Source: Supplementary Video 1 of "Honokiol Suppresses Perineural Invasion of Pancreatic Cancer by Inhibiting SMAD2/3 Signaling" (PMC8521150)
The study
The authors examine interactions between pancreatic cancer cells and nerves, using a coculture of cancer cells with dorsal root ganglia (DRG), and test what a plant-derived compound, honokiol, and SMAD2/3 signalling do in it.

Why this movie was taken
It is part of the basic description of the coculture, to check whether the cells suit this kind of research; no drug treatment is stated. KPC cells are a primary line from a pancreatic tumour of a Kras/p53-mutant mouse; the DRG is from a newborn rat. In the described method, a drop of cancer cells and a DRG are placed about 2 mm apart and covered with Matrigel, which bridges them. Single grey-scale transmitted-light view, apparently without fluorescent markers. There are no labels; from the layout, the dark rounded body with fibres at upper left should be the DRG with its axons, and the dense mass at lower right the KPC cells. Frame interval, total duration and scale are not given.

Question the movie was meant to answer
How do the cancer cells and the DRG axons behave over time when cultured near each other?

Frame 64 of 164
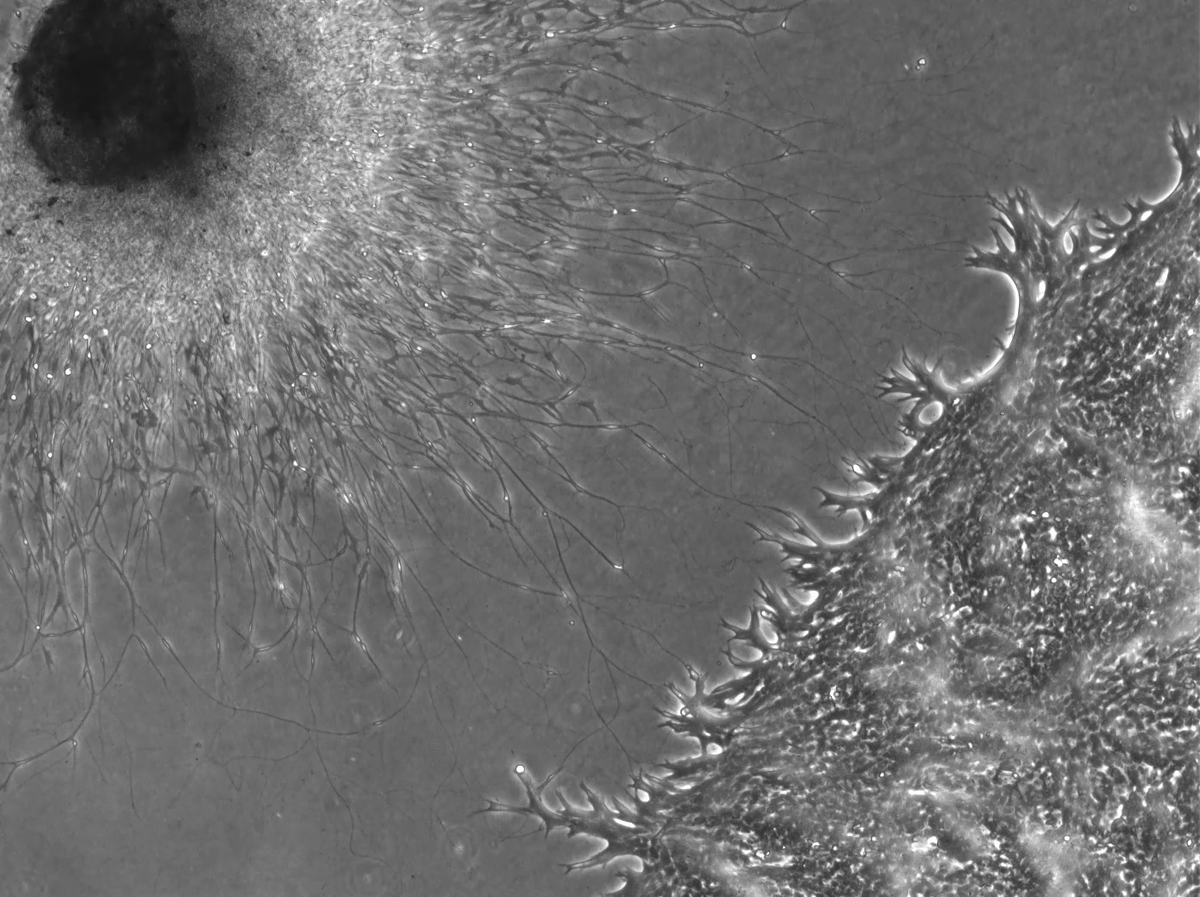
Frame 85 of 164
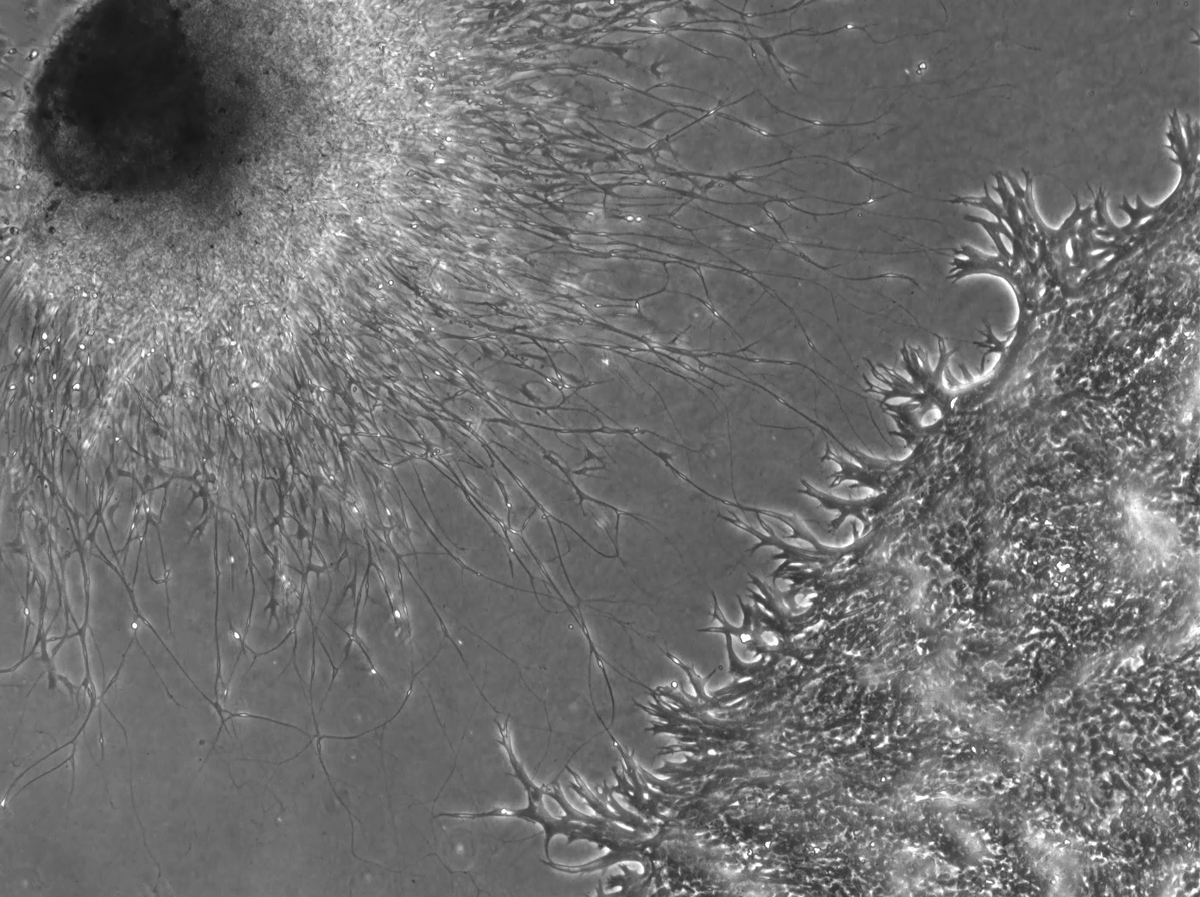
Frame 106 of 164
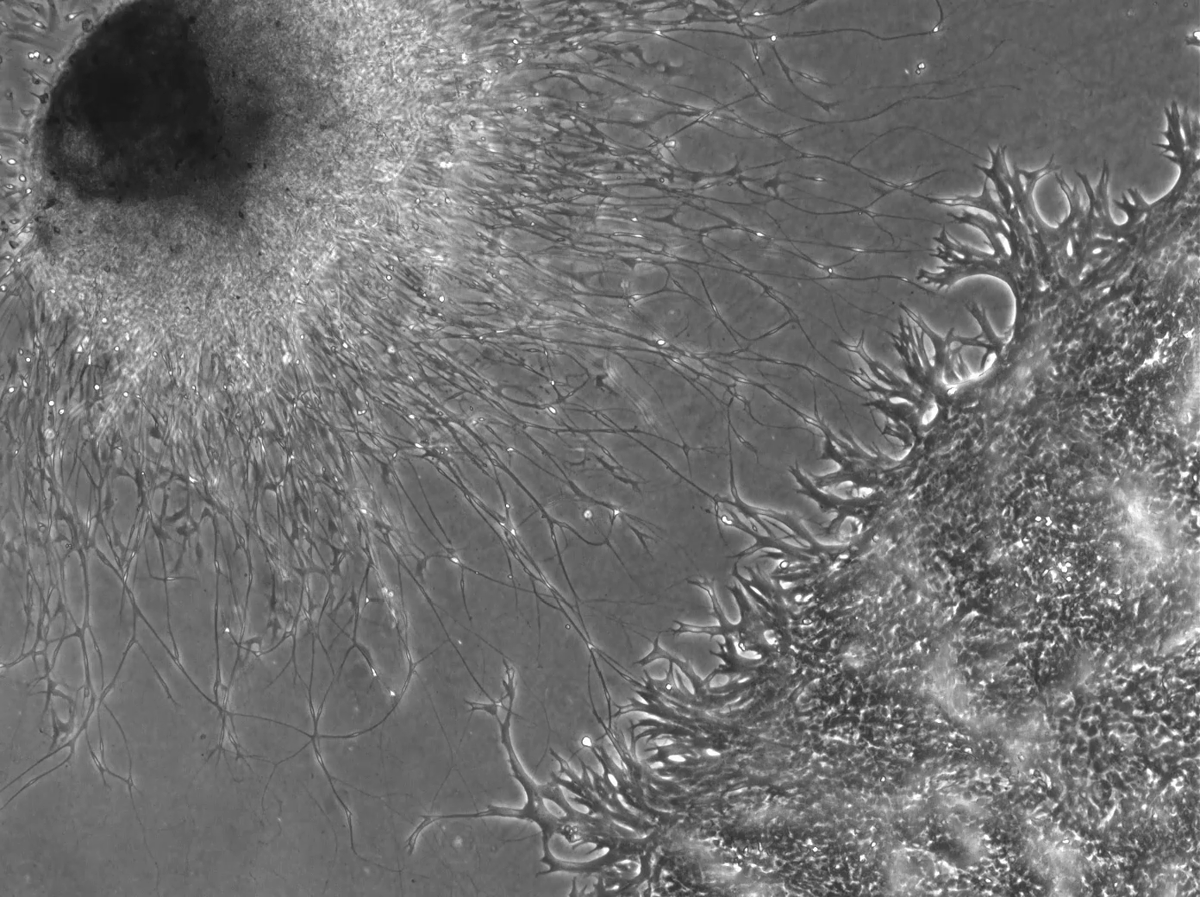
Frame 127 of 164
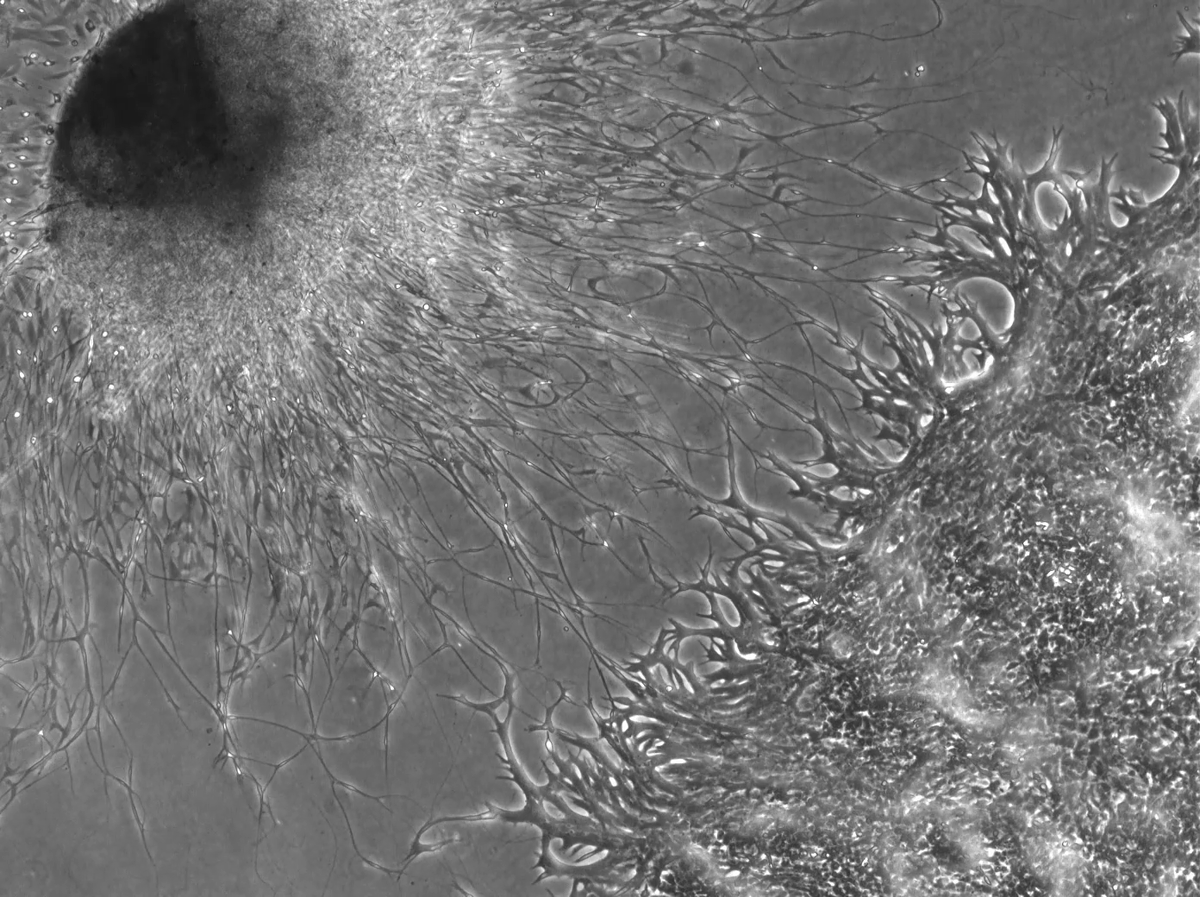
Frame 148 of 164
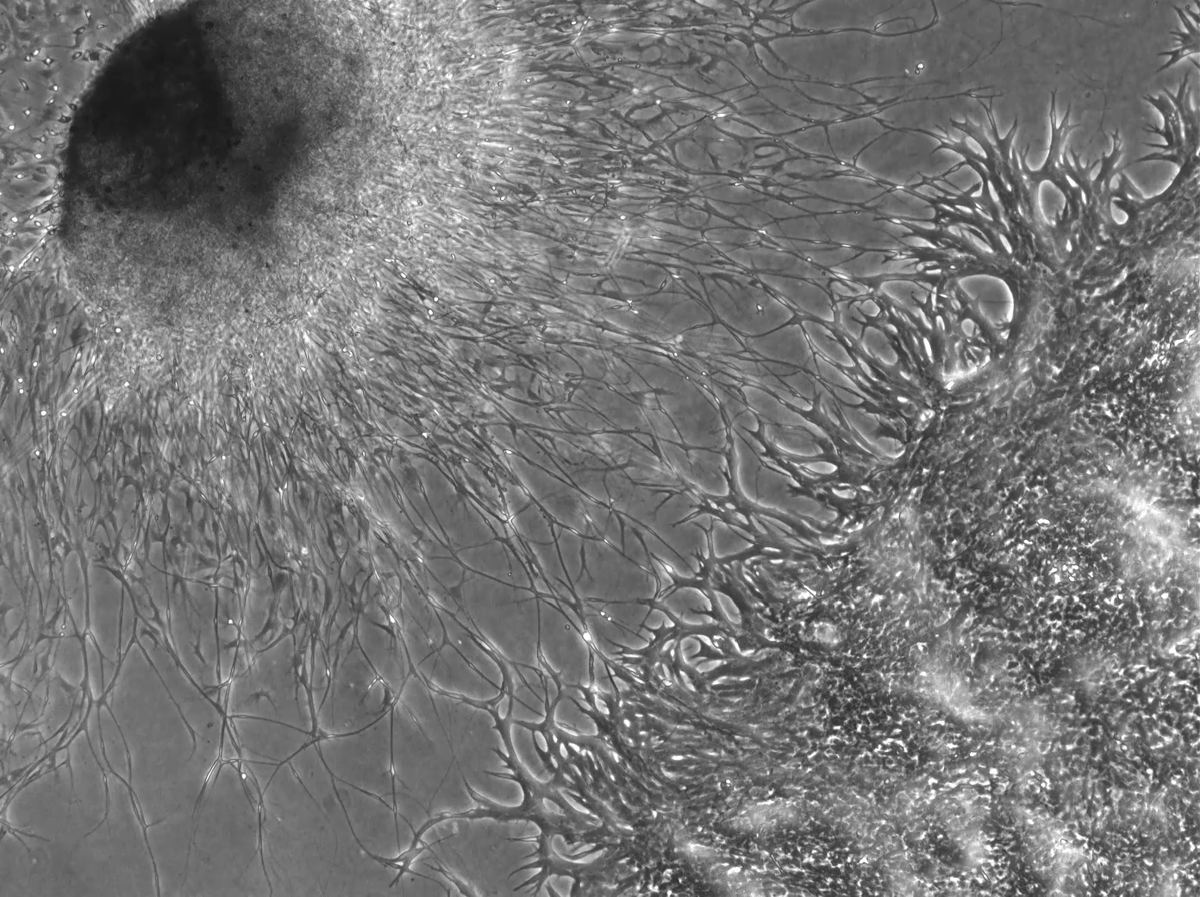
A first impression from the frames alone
An axon thickens progressively from its tumour end toward the ganglion. Seen, as recorded in the notes: a thin fibre meeting the mid-border thickens first at the tumour end, and the thickening then spreads along it by frame 127. Inference: cancer cells advancing along the axon are the likeliest cause, which makes this the strongest candidate here for an early step of perineural invasion. Alternatives are a Schwann cell already at the tumour end moving back, or axons bundling from the contact point. Most other strands gain cells from the ganglion side, so this direction is unusual within the movie.

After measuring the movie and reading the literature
A nerve fibre thickens from its tumour end
Where a thin nerve fibre touches the edge of a pancreatic tumour culture, a thick sleeve creeps up the fibre from the tumour toward the ganglion, probably cancer cells following the nerve, which the paper already shows with fluorescent cancer cells, although this movie has no label to prove it.

The test that matters most, a label telling cancer cells from ganglion-derived cells, cannot be run on this movie. What follows is a confirmed direction and an inferred cell type.

A thin fibre from the ganglion side is already attached to a tumour process by frame 76. From about frame 94 its lower end darkens and then gains a bright phase halo, and the change climbs away from the tumour. Darkness began at frames 94, 98, 102, 108, 113 and 118 for successive 10-px steps up the fibre, and the halo followed in the same order. Three halo thresholds gave rank correlations near -0.99 and 1.2-1.7 px per frame. Local drift was under 2 px through frame 126, and lines beside the fibre showed no such front. By frame 127 the line is a two-walled sleeve.

Two qualifications apply. The upper end is not passive: spindle bodies, probably Schwann cells, descend and turn off along a branch or a crossing fibre, so tumour-first holds only for the lower 50-60 px. And the direction is not unusual: of three hand-picked fibres, all show a tumour-to-ganglion halo front, two also in darkness, and the third fails in darkness (rho -0.02).

I put KPC advance along the fibre at about 65%. The sleeve is continuous with the tumour outline, a lens between its walls drifts toward the ganglion (noisy automatic support), and its halo is brighter than four ganglion-side segments (34-60 against 5-31 grey levels). The paper's labelled images show KPC strands of this form along DRG fibres. Against this, the spacing of the halo peaks does not separate sleeve from ganglion-side strands, so width gives no support. The main rival, a ganglion-derived glial cell turning back, is about 25%: such a body reached the junction at frames 90-94, just before the base thickened, and DRG outgrowth carries S100-positive cells. Axon bundling is less likely.

The biology is not new. The paper states that KPC cells migrate along the axon after contact and shows it in stills. Pancreatic cancer cells tracking along neurites in this type of assay were reported earlier (PMC3386941), and Schwann cells arriving first was recorded for cervical cancer (PMC7000531). What is left is one measured front in one unlabelled, unreplicated movie. Labelled KPC and glia at such a junction would show which cell makes the sleeve.

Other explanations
1. A ganglion-derived glial cell turns back up the fibre (about 25% as main cause). For: a bright spindle body came down the neighbouring strand from about (722,501) at frame 83 to (737,505) at frame 90 and about (746,510) at frames 91-94, 0-4 frames before the base thickened; a second reached about (708,495) by frame 96; DRG outgrowth carries S100-positive nucleated cells; width does not exclude it. Against: the first body seems to go on toward the tumour as a small knot, (746,515) to (754,529) by frame 106, an uncertain link; the sleeve joins the tumour contour and has a brighter halo.
2. Axons bundling from the contact point (about 7%). For: fibres merge nearby. Against: a two-walled sleeve with a drifting lens, and no second axon seen joining the lower half.
3. Drift, focus or threshold artefact (under 3%). Against: small local drift, flat side lines, same order at all halo thresholds.
A mixture of KPC and glia cannot be separated without labels.

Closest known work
Nearest: PMC8521150 (source, opened): same cells and coculture, KPC migration along the axon after contact, in labelled stills. Left over here: the frame-by-frame front on one fibre.
PMC3386941 (passages opened): MiaPaCa2 cells 'track along neurites in a linear, unidirectional manner' in Matrigel with DRG. Same process; different line, and area measured rather than a front.
PMC7000531 (passages opened): 12 h confocal recording; Schwann cells reach HeLa cells first, then after contact the cancer cells move toward the DRG. Same order as suggested here; different cancer, labelled. It cites Demir 2014 and Deborde 2016 for pancreatic cancer.
PMC4811155 (Deborde 2016): tried, not in the open collection.
PMC8809009 and PMC11364772: abstracts only.

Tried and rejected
Contiguous-width kymograph: failed when a bright lumen opened, giving false narrowing and scattered onsets; replaced by darkness and halo with side lines.
Sleeve wider than ganglion-side strands: tested and not supported by halo peak separation; only the halo is brighter. My earlier visual claim is withdrawn.
Automatic lens tracking: noisy, direction only.
Drift estimate at frame 130 (8.1,-10.7): rejected as a mismatch, since neighbouring structures do not move that far.
Claim that this direction is unusual in the movie: weakened by fibres 2 and 3. Fibre 3 fails in darkness.
No conversion to microns or hours: no scale or interval is given.

